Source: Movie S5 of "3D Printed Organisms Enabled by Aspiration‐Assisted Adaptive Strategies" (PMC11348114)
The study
The authors build a multi-nozzle printer, guided by machine vision and a laser height sensor, meant to pick up organisms by vacuum and place them on targets.

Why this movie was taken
It concerns cryopreservation of wild-type zebrafish embryos and brine shrimp (Artemia) embryos. Cryotops are flat polypropylene film tips on wooden rods, set at random positions and three heights (about 4.6, 7.9 and 11.1 mm). For zebrafish, the set-up uses embryos in a dish of freshwater, a 510 µm picking nozzle and a 150 µm nozzle for cryoprotectant droplets (about 3 µL); green and red are food dyes in the droplets. For shrimp, a mesh-filtered nozzle (250 µm, 60 µm mesh) handles embryos in cryoprotectant. Vitrification is in liquid nitrogen; rewarming is by laser pulse (zebrafish, with gold nanorods) or in seawater (shrimp). The file joins separate clips with printed titles and playback speeds (8× in the first, 1× in the last, a close-up view); the full clip list is unsure. No clock or scale bar is visible in the two frames checked.

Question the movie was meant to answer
How does the printer handle embryos and droplets at the cryotops, and what is the state of the organisms after cryopreservation and rewarming?

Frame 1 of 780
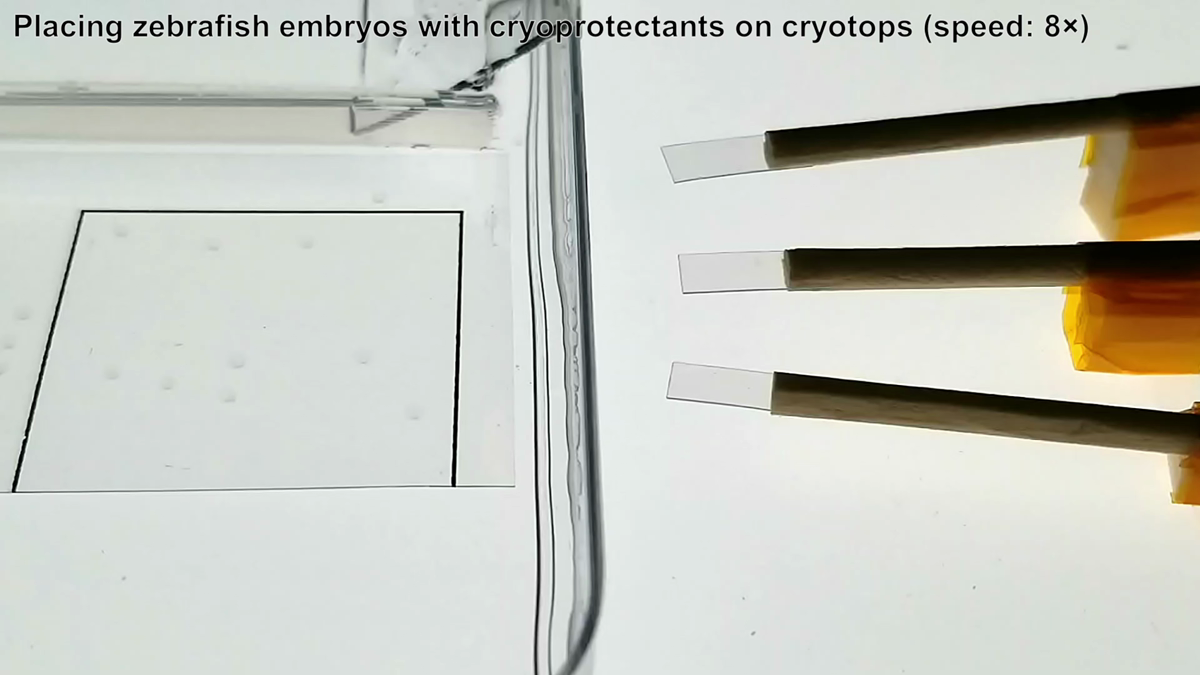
Zebrafish embryos lie scattered in their dish of freshwater, with no cryoprotectant droplet yet on the cryotops. Nine show as faint, pale discs inside the outlined picking area and about four more around it, as expected of transparent embryos; stage, chorion and viability cannot be read at this scale.

Such embryos are hard to freeze. From other work, each is a large, water-rich body with a big yolk and membrane barriers that admit water and cryoprotectant slowly, so ice can form inside and rupture cells and yolk. One remedy is to inject cryoprotectant and gold nanorods into the yolk at the high cell stage, before any bath (PMC10990426); whether that was done here cannot be seen. Vitrification then cools the loaded tissue into a glass faster than crystals can grow. Rewarming must be faster still, hence the nanorods, which turn a laser pulse into heat.

The printer must lift an embryo by gentle suction, probably against a 510 µm mouth narrower than the embryo, without tearing it, then set it on a thin film with only about 3 µL of fluid, little enough to cool quickly. The three film tips are bare, so this is the state before transfer. Survival remains untested.

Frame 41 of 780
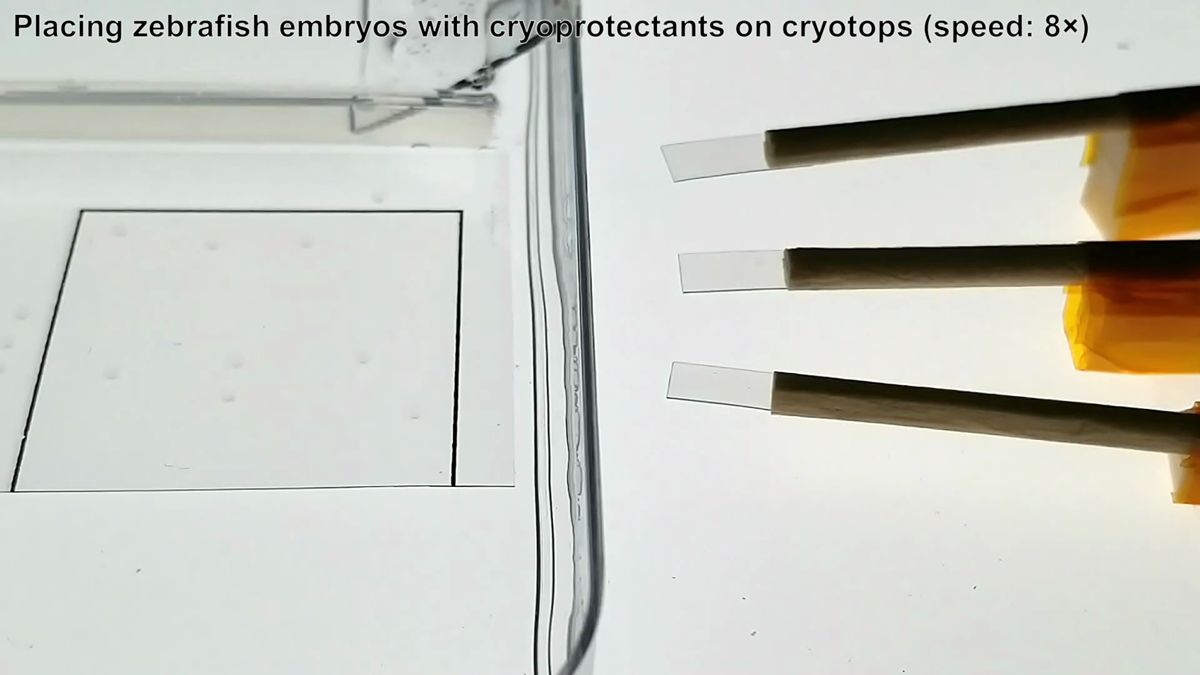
The printer has taken one zebrafish embryo from the group. A steel nozzle came down onto the embryo on the left side of the small central cluster, and once the nozzle left, that embryo's pale disc was gone and a small clear bead hung at the nozzle mouth. Its neighbours, only a few embryo widths away, stayed where they were, so the suction acts very locally: water drawn into the mouth probably pulls the nearest embryo until it plugs the opening, and inflow then drops.

From then on a pressure difference presses the embryo against the rim. The bead sits outside the mouth, as expected if the embryo is held there and not swallowed, though clinging water may make up part of it. If the chorion is still present, this tough protein envelope would bear most of the load; without it, the thin cell layer and yolk membrane would have to. Neither the chorion nor any damage can be resolved here.

All three films are still bare and undyed, so the embryo has not been delivered and is being carried out of view, not yet exposed to cryoprotectant at a cryotop.

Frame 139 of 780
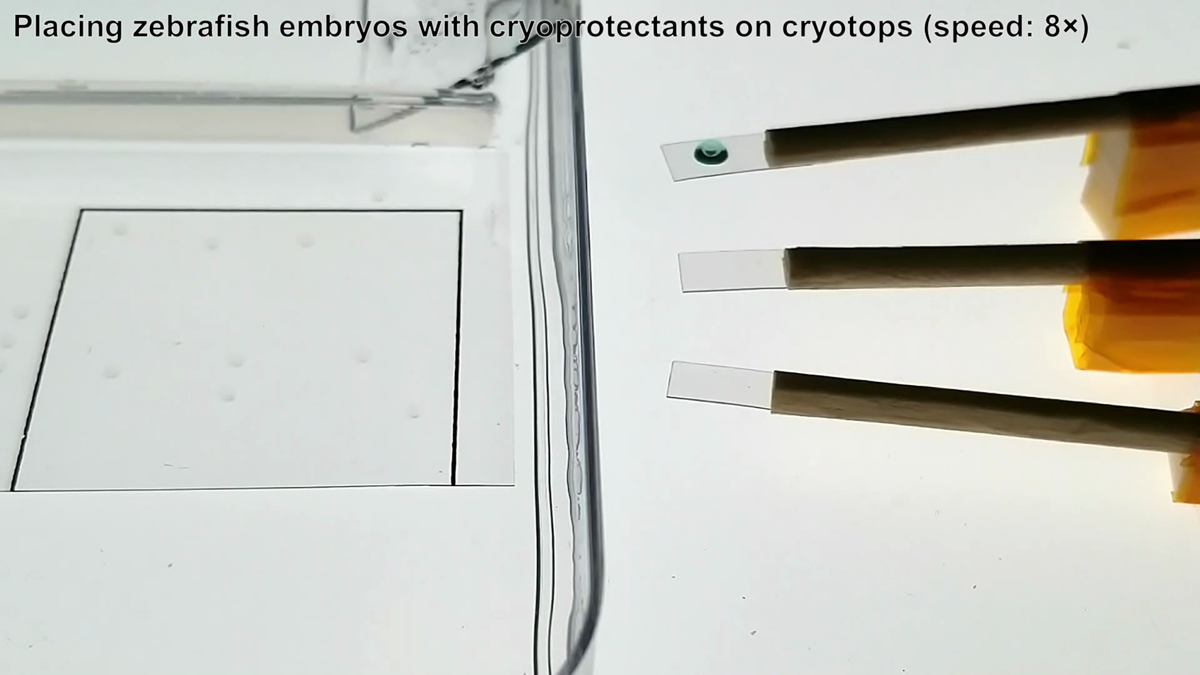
The embryo has now gone from freshwater to cryoprotectant. The nozzle set it down firmly enough to bend the thin film, which sprang back on release, so the embryo was briefly squeezed between mouth and film; the film's flexibility probably limits that load. It stayed as a small, clear, dark-edged bead, probably the embryo in a thin shell of carried-over water, until a much larger dyed droplet was laid over it. That order keeps carried water low, so the cryoprotectant is diluted little.

The osmotic challenge should begin here. In other work, water leaves zebrafish embryos faster than cryoprotectants enter, and the yolk syncytial layer is a strong barrier, so cells probably shrink first while the yolk loads poorly unless it was injected beforehand. Inside the fresh droplet an irregular pale outline soon smoothed into a steady ring, which may be carried-over water mixing in, the embryo, or refraction by the dome, so neither shrinkage nor viability can be judged. The dye shows only where the solution is, not what has entered.

The droplet holds its shape instead of spreading, as expected on polypropylene, keeping the embryo bathed. The other embryos remain in freshwater, and the other films are bare.

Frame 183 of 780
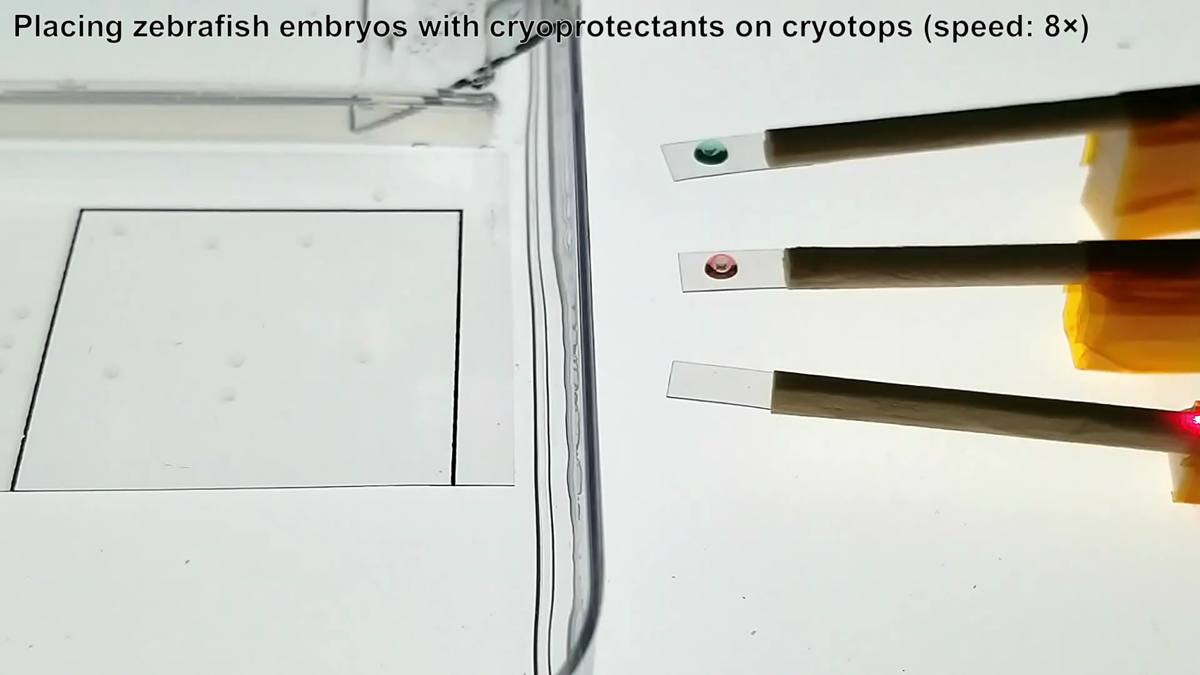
A second embryo has gone from freshwater to cryoprotectant, while the first has stayed in its droplet throughout, so their exposures are now staggered. That matters because longer contact lets more cryoprotectant in but, in other work, also adds toxicity.

The nozzle took the embryo near the right edge of the outlined area, and its disc vanished there while its neighbours stayed put. A clear, rounded bead, slightly wider than the steel tube, then hung below the mouth. This supports the earlier idea that suction holds the embryo against the rim rather than swallowing it, though clinging water may make up part of the bead.

On the middle film the nozzle pressed the bead down until the film bent, as at the first delivery, then left it behind; capillary adhesion to the film probably helped detach it. The bead sat as a compact body with no visible spill before the dyed droplet covered it. Gross rupture under that brief squeeze therefore seems unlikely, but small tears cannot be excluded. The first droplet has not visibly spread or shrunk, and its embryo's internal response remains hidden.

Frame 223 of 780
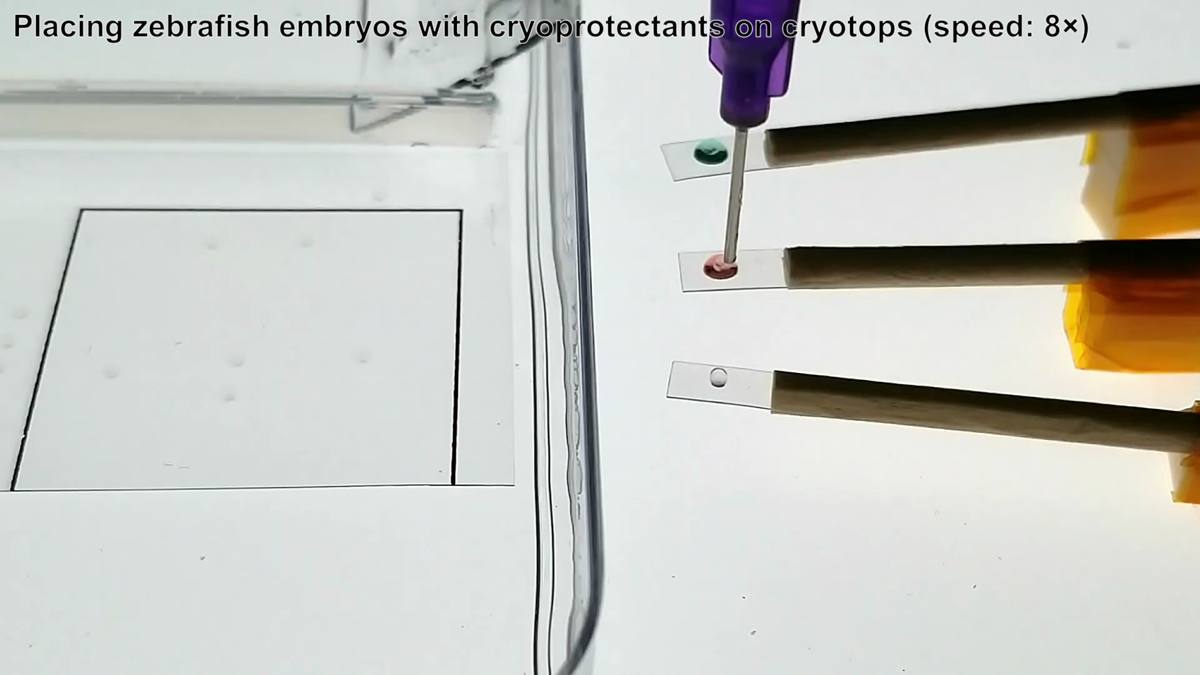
A third embryo has moved from the dish to the last film but is still in freshwater, so all three exposures are now staggered. The embryo at the upper left of the outlined area vanished after the nozzle dipped there, while its neighbours stayed put. A clear bead then hung from the mouth, was pressed onto the film until the film bent, and now sits rounded with no visible spill, so the embryo has withstood the same brief squeeze as the others. The empty nozzle appears over the middle droplet, but is probably just rising in front of it, as that droplet keeps its outline.

The more telling change is around the second embryo. The pale ring inside its droplet was distinct soon after coverage, then faded over this interval. Refraction by an unchanged dome should persist, so the ring was more likely a clear shell of carried-over water, now mixing with dyed cryoprotectant. Changing glare or embryo movement could also contribute. Such mixing would raise the osmotic challenge at the embryo's surface, but does not show that cryoprotectant has entered its cells or yolk.

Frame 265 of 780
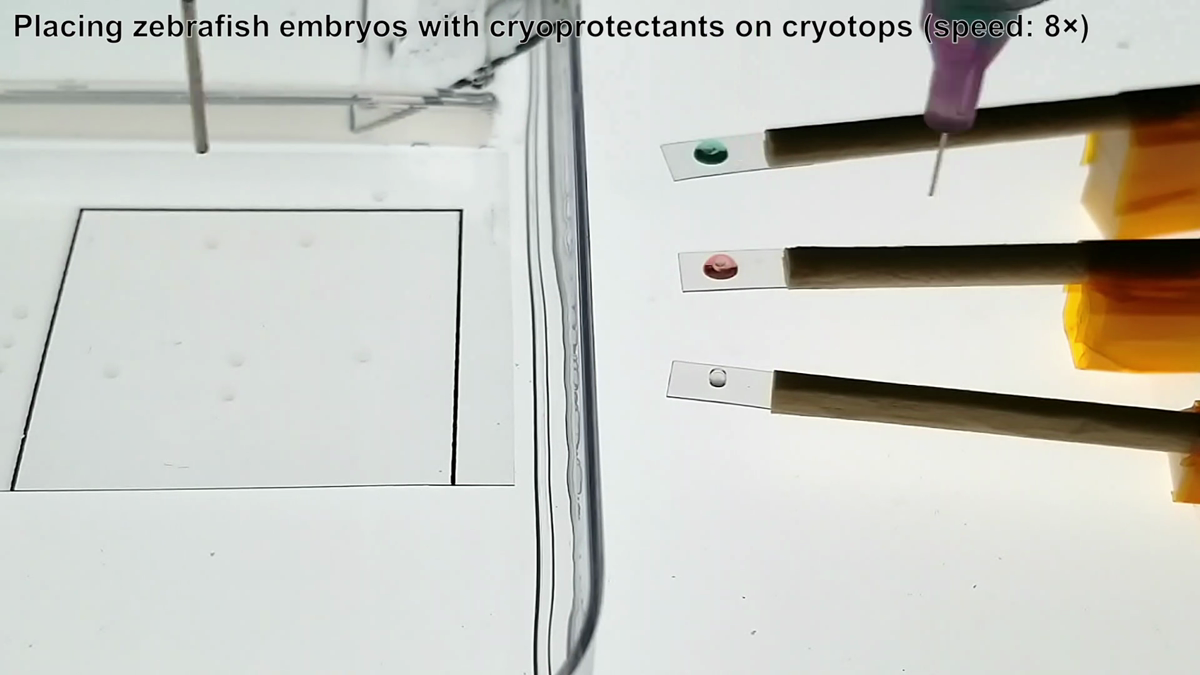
The third embryo is still waiting in freshwater while the first two stay in cryoprotectant, so the gap between their exposures is widening. Its clear bead keeps nearly the same rounded outline, with no resolvable shrinkage or spill. The thin shell of water is therefore still protecting it from drying, although a bead this small has a lot of surface for its volume. Evaporation would concentrate its solutes only slightly over a wait this short.

The picking nozzle pauses near the first droplet with no bead at its mouth, which supports a clean release of the embryo. It then swings back over the dish as the finer dispensing nozzle comes in near the films, probably to cover this embryo, but no droplet has landed yet.

The two dyed droplets hold their shape. A pale mark persists inside the middle one, which weakens my earlier inference that the carried-over water was mixing in; surface refraction or the embryo itself could explain it.

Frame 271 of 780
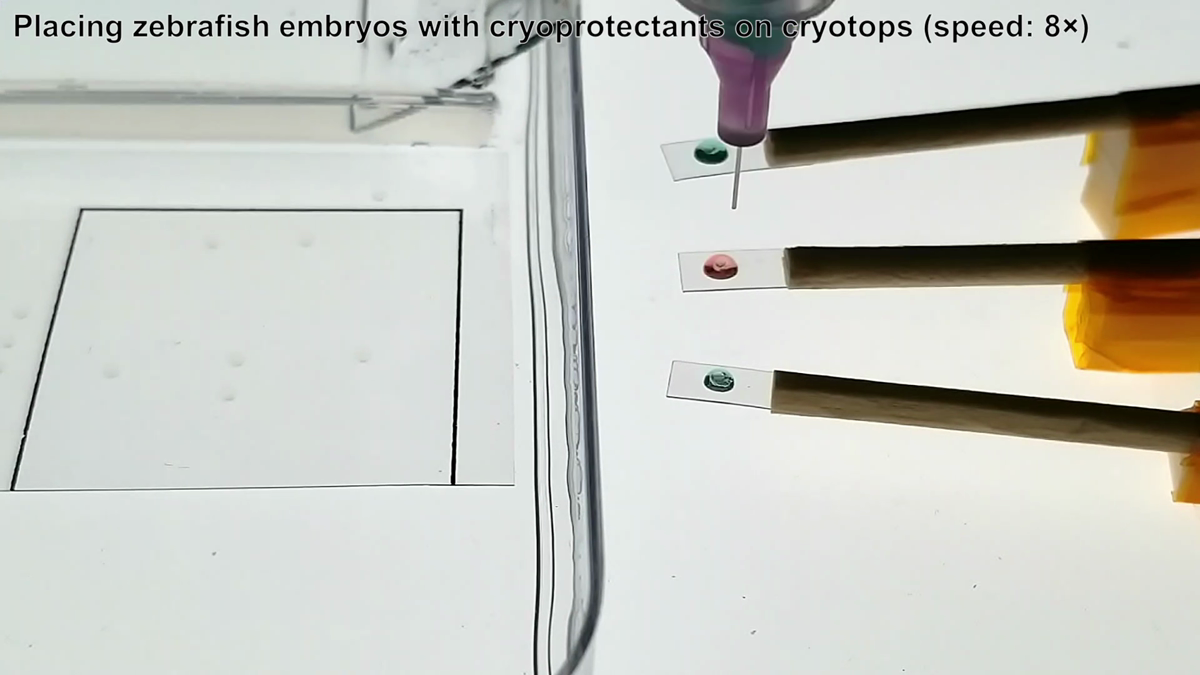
The third embryo has now passed from freshwater into cryoprotectant, so all three embryos are exposed, the last for the shortest time. Its clear bead was intact until the fine nozzle arrived, then a dyed droplet enclosed it almost at once and the nozzle withdrew. The bead was not visibly pushed along the film, so the fluid probably closed around the embryo by capillarity without sweeping it away.

Inside this fresh droplet is a sharp, bright-edged outline, near the bead's former size, which quickly becomes irregular and curled. Cryoprotectant bends light more than water does, so these edges are probably the carried-over water, or fluid around the embryo, being stirred into the denser solution. The older droplets show only smaller marks, which partly revives the mixing idea I had weakened, though surface glare could still contribute. Mixing this fast would bring the osmotic challenge to the embryo's surface promptly, while uptake across its membranes should be far slower and cannot be seen here.

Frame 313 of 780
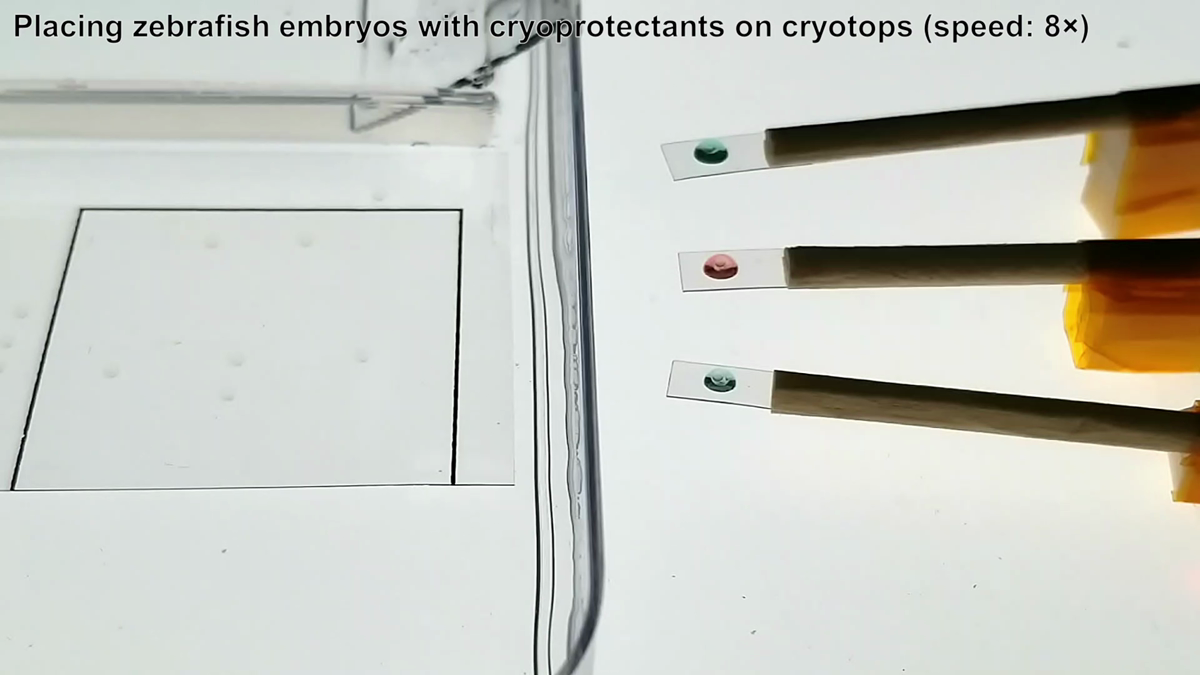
All three zebrafish embryos now sit undisturbed in cryoprotectant, with the dispensing nozzle gone and the remaining embryos still in freshwater. Around the third embryo, the curled, bright edges smooth quickly into a rounder pale patch, which then changes only slightly. That fast-then-slow course fits carried-over water being stirred by the incoming fluid, with slower diffusion afterward, so it supports the mixing idea. The lasting pale mark, like the one around the second embryo, could be the embryo, residual dilute fluid or refraction at the dome.

With stirring over, the slow step is probably transport across the embryo's own barriers: water leaving its cells, and cryoprotectant entering slowly, with the yolk lagging. No shrinkage can be resolved. The droplets neither spread nor visibly shrink, so each embryo stays bathed. Nothing has been cooled yet, so neither glass formation nor survival has been tested.

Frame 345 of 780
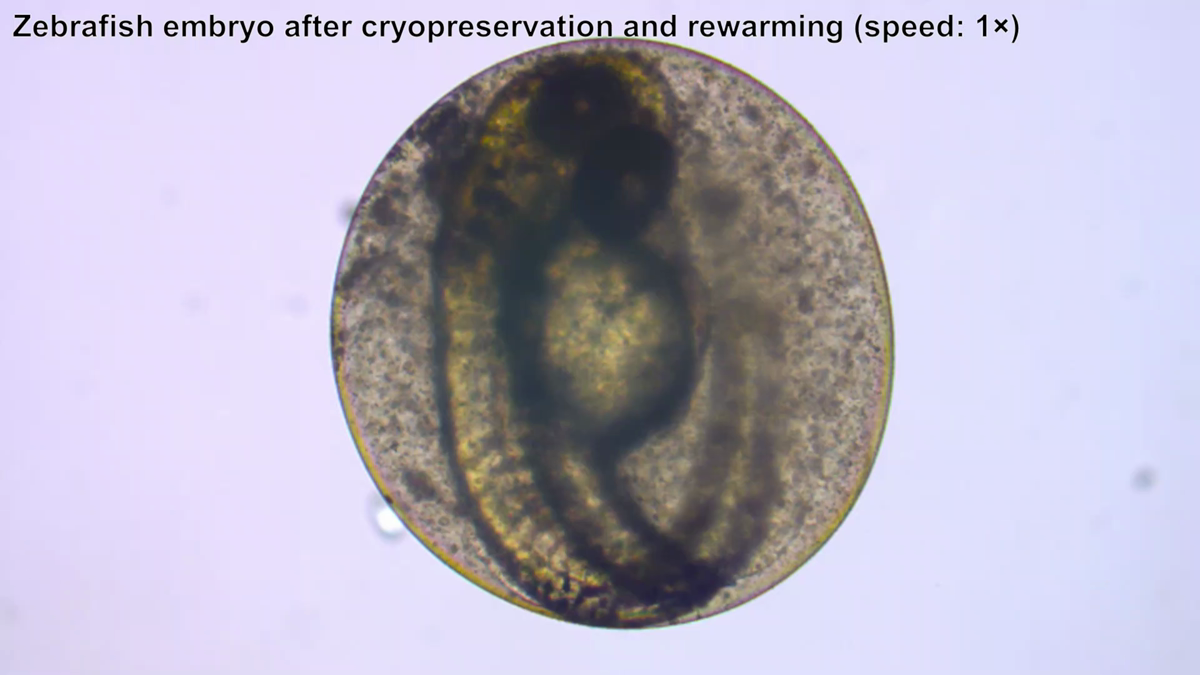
The third embryo's droplet is topped up: a nozzle with the second dye comes over its film, and the droplet widens slightly, by about an eighth in visible outline, while the other two do not change. It then takes on a mixed tint and keeps it. The pale patch inside is stirred again and resettles. The two solutions have merged, so I was premature in saying that stirring was over. Fresh fluid probably thins the boundary layer around the embryo, but its uptake stays hidden.

The movie then cuts past cooling and laser rewarming to an embryo, not necessarily one of these three. It has paired pigmented eyes, a rounded yolk and a segmented trunk with a curled tail inside a smooth chorion, probably at about 1.5–2 days of development. In a closely related method, embryos are injected and frozen at the high cell stage, a few hours after fertilisation (PMC10990426). If that was done here, eyes and somites were built after rewarming, which would be stronger evidence of living cells than preserved form; if freezing came later, they show only that ice did not grossly rupture the tissue. The dark grains across the chorion could be residual nanorod aggregates or leaked cell material. Heartbeat or movement is still needed.

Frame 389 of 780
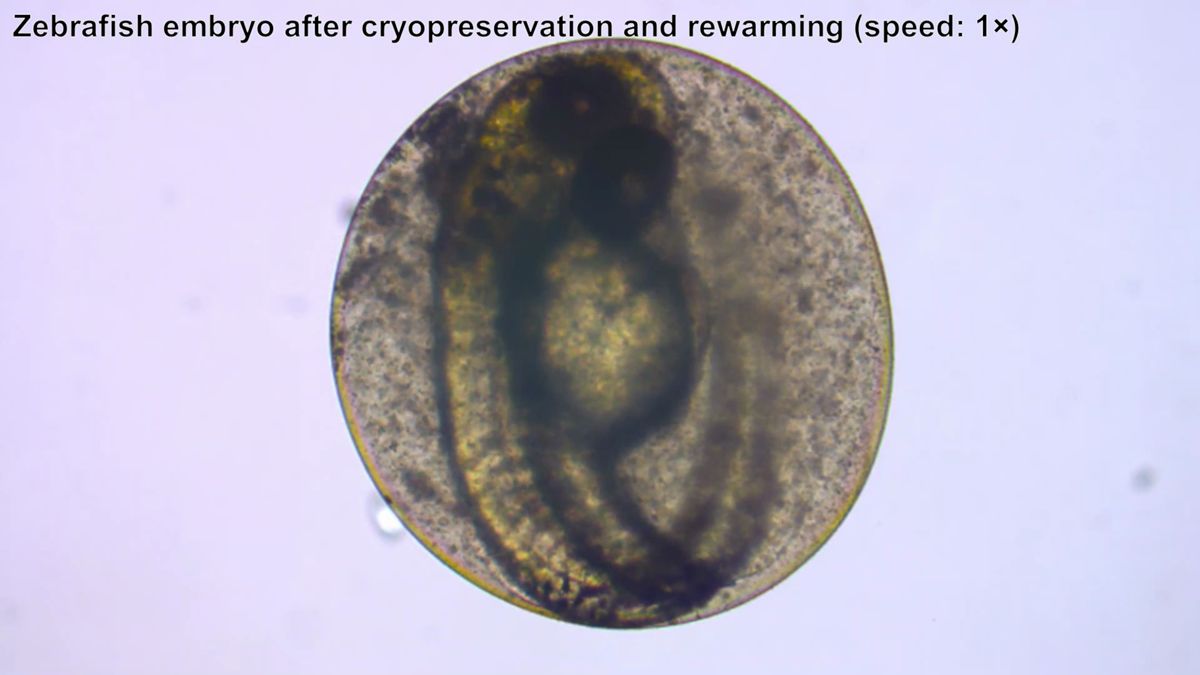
The rewarmed embryo shows no sign of activity over this interval: its trunk and tail neither coil nor twitch, its eyes and yolk hold their positions, and no heartbeat or blood flow can be made out. The grains across the chorion also keep their pattern, so nothing inside is visibly stirring the fluid around the embryo, although grains stuck to the chorion would stay put anyway.

Stillness at normal speed over so short a stretch does not prove death. In other work, embryos of about this age often rest between movements, and residual cryoprotectant or injury to nerve and muscle can suppress them. A beating heart is a better test, but it would lie between head and yolk, where the tissue here is dark and blurred. The chorion and yolk neither swell nor collapse, so no rapid osmotic leak is evident. The embryo's anatomy is therefore well formed, whether preserved from before freezing or built after rewarming, but its present function is still undemonstrated.

